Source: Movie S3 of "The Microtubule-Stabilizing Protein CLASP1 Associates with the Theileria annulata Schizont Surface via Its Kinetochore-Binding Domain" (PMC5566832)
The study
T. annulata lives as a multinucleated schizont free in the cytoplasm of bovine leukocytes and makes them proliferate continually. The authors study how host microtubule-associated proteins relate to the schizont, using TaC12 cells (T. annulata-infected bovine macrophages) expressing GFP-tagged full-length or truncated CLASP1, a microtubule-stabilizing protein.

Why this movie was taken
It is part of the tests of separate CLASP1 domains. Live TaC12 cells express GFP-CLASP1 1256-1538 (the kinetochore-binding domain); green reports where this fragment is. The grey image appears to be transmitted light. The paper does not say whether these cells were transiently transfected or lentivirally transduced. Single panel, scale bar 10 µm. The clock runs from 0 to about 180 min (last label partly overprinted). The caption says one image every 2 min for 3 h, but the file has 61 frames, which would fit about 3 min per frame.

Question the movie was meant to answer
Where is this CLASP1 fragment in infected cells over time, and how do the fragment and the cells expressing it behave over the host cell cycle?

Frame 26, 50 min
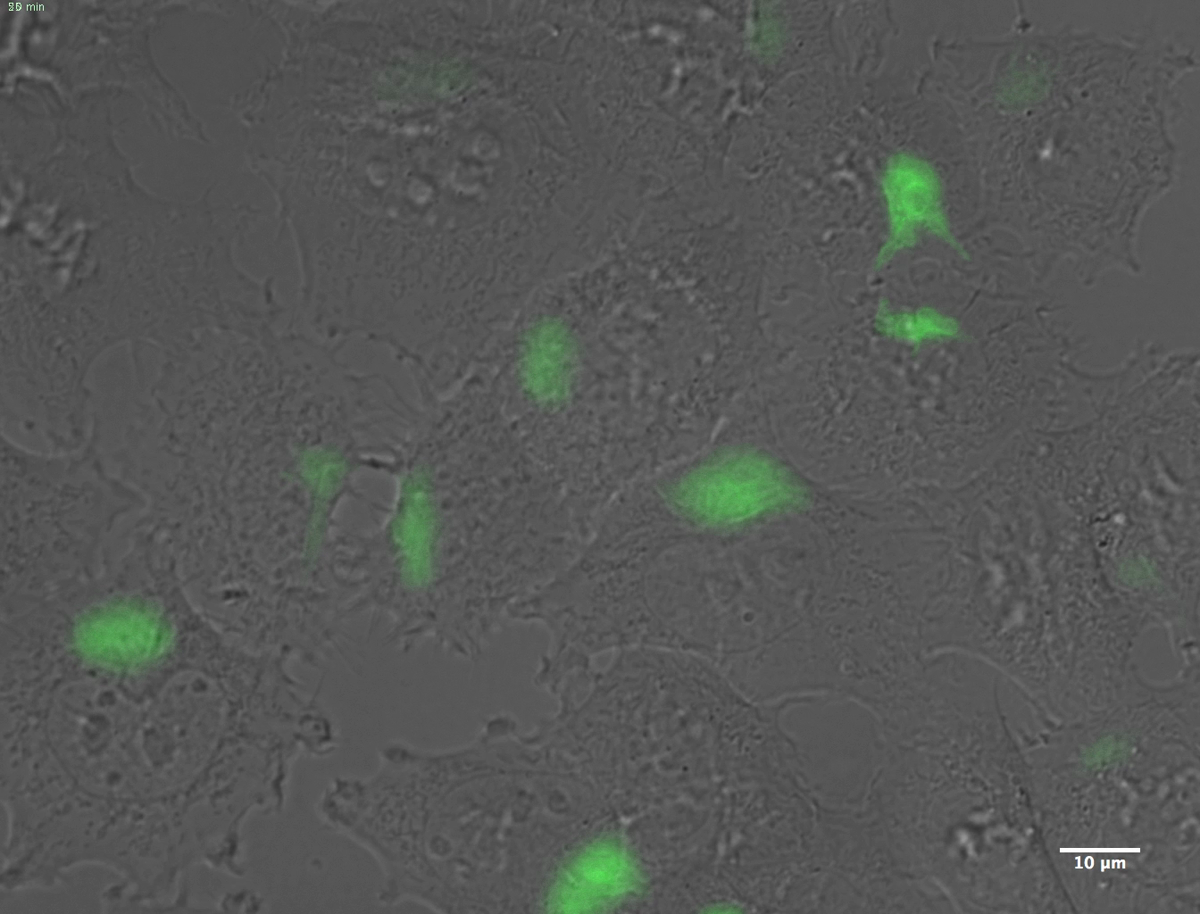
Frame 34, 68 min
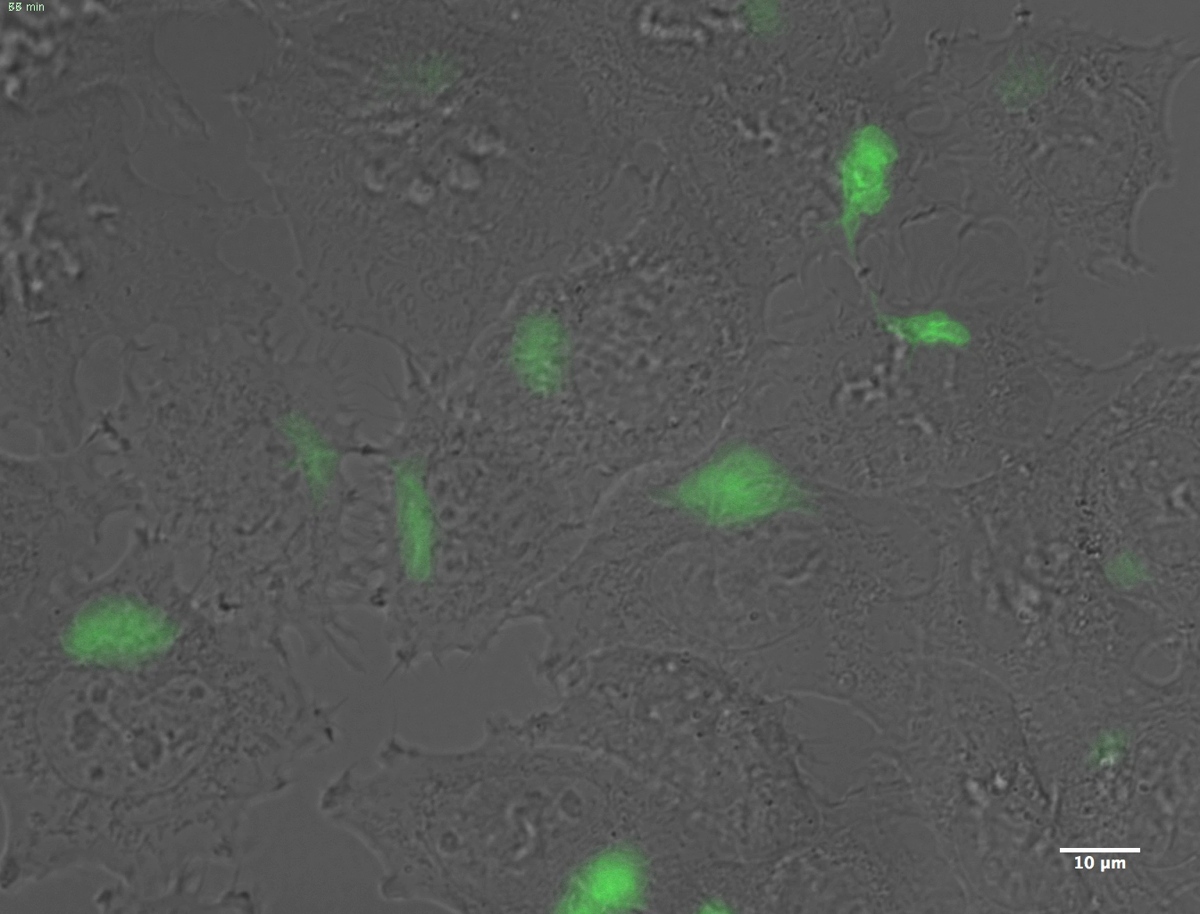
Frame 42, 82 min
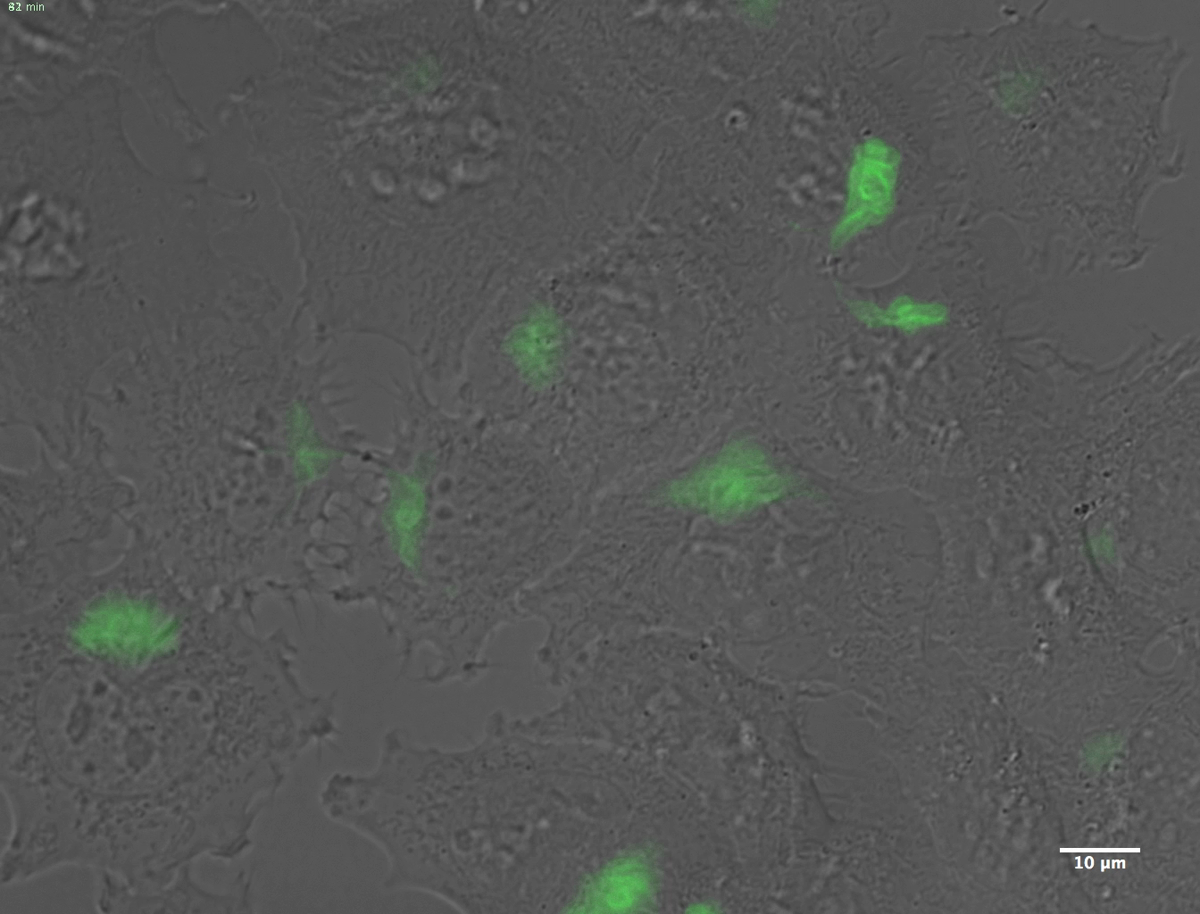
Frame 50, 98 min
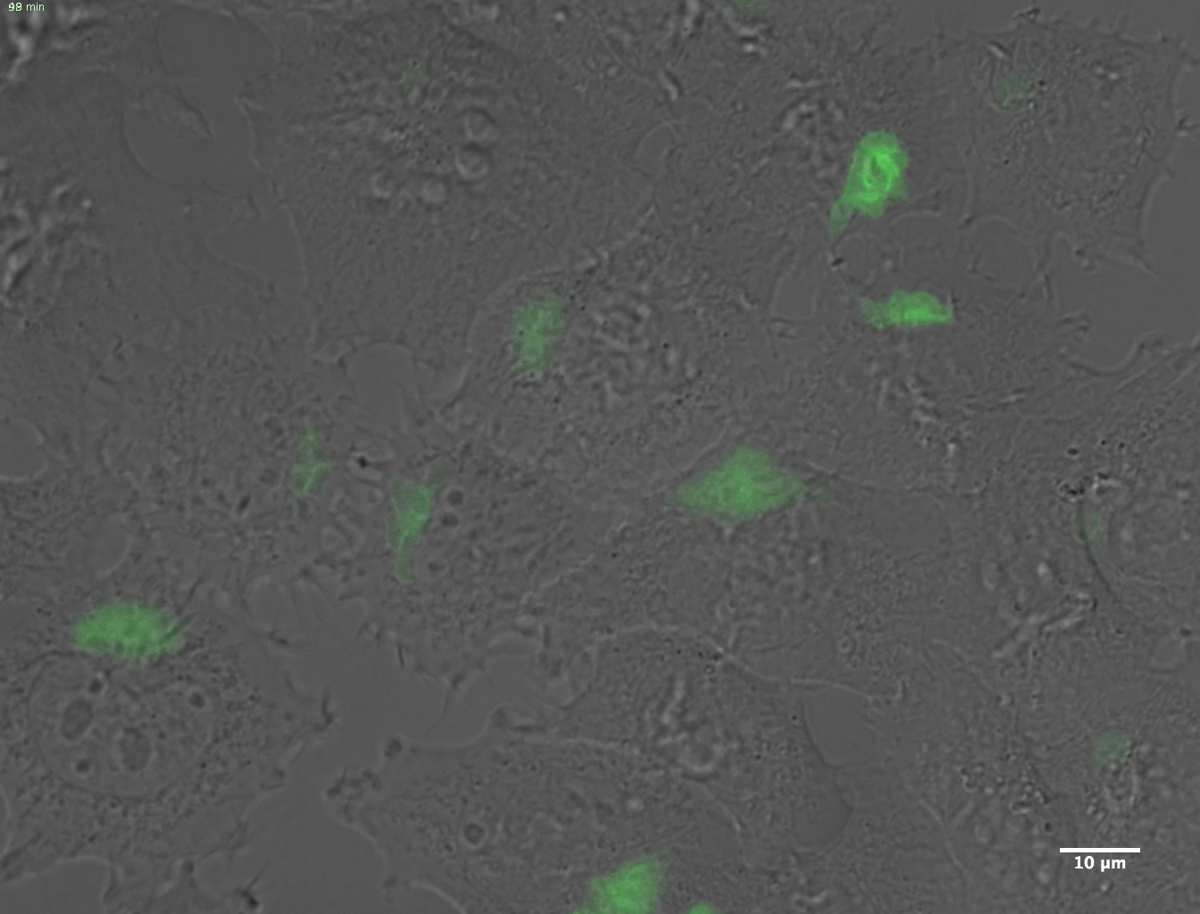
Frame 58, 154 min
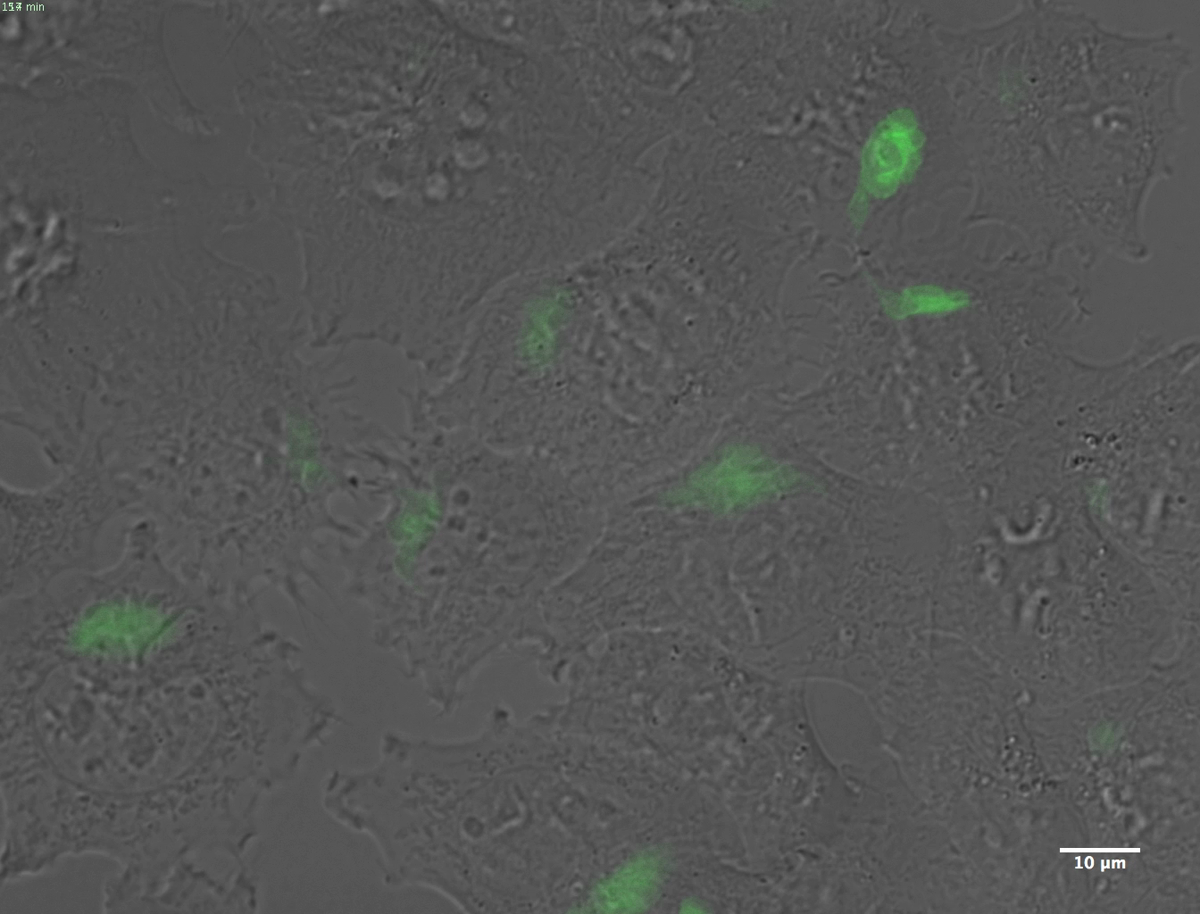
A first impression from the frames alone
The daughter pair whose parasite pieces keep reaching toward the bridge also keeps its midbody; the pair whose pieces turn away appears to lose its bridge first. Seen: the earlier pair divided about seven frames before the second pair. It still has a midbody at frame 61, and its larger schizont piece keeps a stalk or bulb aimed at it almost throughout. In the second pair the pieces become a branched form and a body with a tail away from the bridge. Around frames 52-58 the bridge then slackens and the dark spot is left with no visible strand. Established: material trapped in a bridge can delay abscission in other cells. Inference: probable parasite surface, or CLASP1-bound microtubules, inside the bridge may prolong the connection, or a long-lived bridge may simply hold the tips. The order is the reverse of what division age alone predicts, but this is only two pairs and neither cut is resolved.

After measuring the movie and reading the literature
Link between parasite tips and bridge unproven
Of two dividing infected cells, one lost the visible strand joining its daughters late in the movie, but whether its parasite lay farther from that bridge depends on how brightness is corrected, so the movie does not show that parasite tips keep daughter cells joined.

A Theileria schizont must be divided each time its host cell divides. The first reader suggested that parasite tips aimed at the bridge go with a longer-lived connection. The tests this needs (many divisions, a membrane marker, GFP-free or uninfected controls) cannot be run here: there are two divisions, and none in the three other movies.

What is seen. The older pair (A) has two green pieces by frames 7-8, the younger (B) by 14-15. B's midbody spot is flanked by a dark strand at 26-34; the left arm survives to 53, and from 54 neither arm is reliably above background, with two borderline values among ruffles. B's spot is pulled about 4 µm to the right-hand cell, and from 58 a spot lies on the other side. This looks like release in 1 of 2 bridges; the cut is resolved in neither.

What is not settled. A's fate cannot be scored: the strand test that works on B misses A's bridge even when it is plainly there. A's spot wanders about 5 µm late on, although weak green below it at 54 and 61 suggests that this arm may persist. B also keeps a spot, so a spot alone proves nothing.

The claimed difference in tips depends on scaling. With one brightness cut-off for both pairs, A's upper tip is nearer the spot in 22-26 of 27 frames, which favours the first reader. With cut-offs scaled to each piece, B's left tip is nearer in 16-25 of 27, and in all nine frames before release. B is about three times dimmer, so the first measure favours A; the second trims A's tapering stalk, so it may favour B. By eye, one of B's two pieces stays pointed at the bridge, while the other grows its tail away.

The overprinted clock seems to be N and 2N minutes; at the caption's 2 min the movie lasts 2 h (inference). B's bridge then lasted about 78 min, A's at least 108 if intact, an unremarkable spread against 2-3 h in fibroblasts.

The passages read and Figs 1-5 and S3 do not report bridge lifetime, but 2F and S3C picture parasite stretched between daughters. Nearest earlier work describes the schizont trapped in the midbody and cut with it, without affecting abscission (PMC2946958). Ordinary, asynchronous abscission is the simplest reading; a parasite-caused delay is untested, not excluded.

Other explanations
The rivals overlap and do not sum to 1.
1. Parasite material or bound microtubules in the bridge delays abscission: about 0.07. For: A, older, keeps its spot; absolute thresholds put A's tip nearer in 22-26 of 27 frames; weak green below A's spot. Against: scaled thresholds reverse this; earlier authors report no effect on abscission; 2 divisions; A's continuity unscored.
2. A long-lived or tense bridge holds the tips (reverse cause): about 0.15. For: tips follow the moving spot. Against: tension not measured; B's left tip stays pointed after the spot moves.
3. Detection only: A's bridge already non-continuous by frame 61, about 0.3. For: A's strand is undetectable even when present; its spot wanders about 5 µm. Against: green below the spot at 54 and 61.
4. Brightness, GFP dose or parasite mass differs (A about 3 times brighter): this affects detection for certain; as a cause it cannot be separated.

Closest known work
Nearest, PMC2946958 (opened at passages): T. annulata schizonts enter the central spindle and midbody, are trapped as a narrow tube and are cut with the bridge; the authors state no effect on abscission. Same: parasite at the bridge, same system. Differs: no per-cell bridge lifetime against occupancy in the passages read. Left as new: only a two-pair timing difference without a demonstrated cause.
PMC2946957 (opened): commentary; the schizont is cleaved as the bridge is severed.
PMC2880791 (opened at passages): overexpressed gp34 disturbs cytokinesis; different cause.
PMC3649978 (opened at passages): EB1 at the schizont; no bridge lifetime in passages returned.
PMC5823655 (opened at passages): 2-3 h abscission in adherent fibroblasts.
PMC4855533, PMC8699595 (not opened, abstracts): chromatin in the bridge or high bridge tension delays abscission.

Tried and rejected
Bridge A was first tracked from a wrong seed; redone in a check. My first draft relied on one scaled threshold (20%); a sweep of eight thresholds shows that the sign flips between absolute and scaled measures, so 'B's tip is as close as A's' was narrowed to 'depends on scaling'. The dark-strand test was rejected as a test of A because it fails there when the bridge is plainly present. Green threads inside the arms lie near the compression floor in B, and some values (B 56, A 42) are partly the spot lying close to the piece; blank points gave 0 to 0.2 at frames 50 and 58, but the frame 30 set reached 73 at its 95th percentile, probably over a bright cell. Two searches for bridge delay by parasites or bacteria found no match.

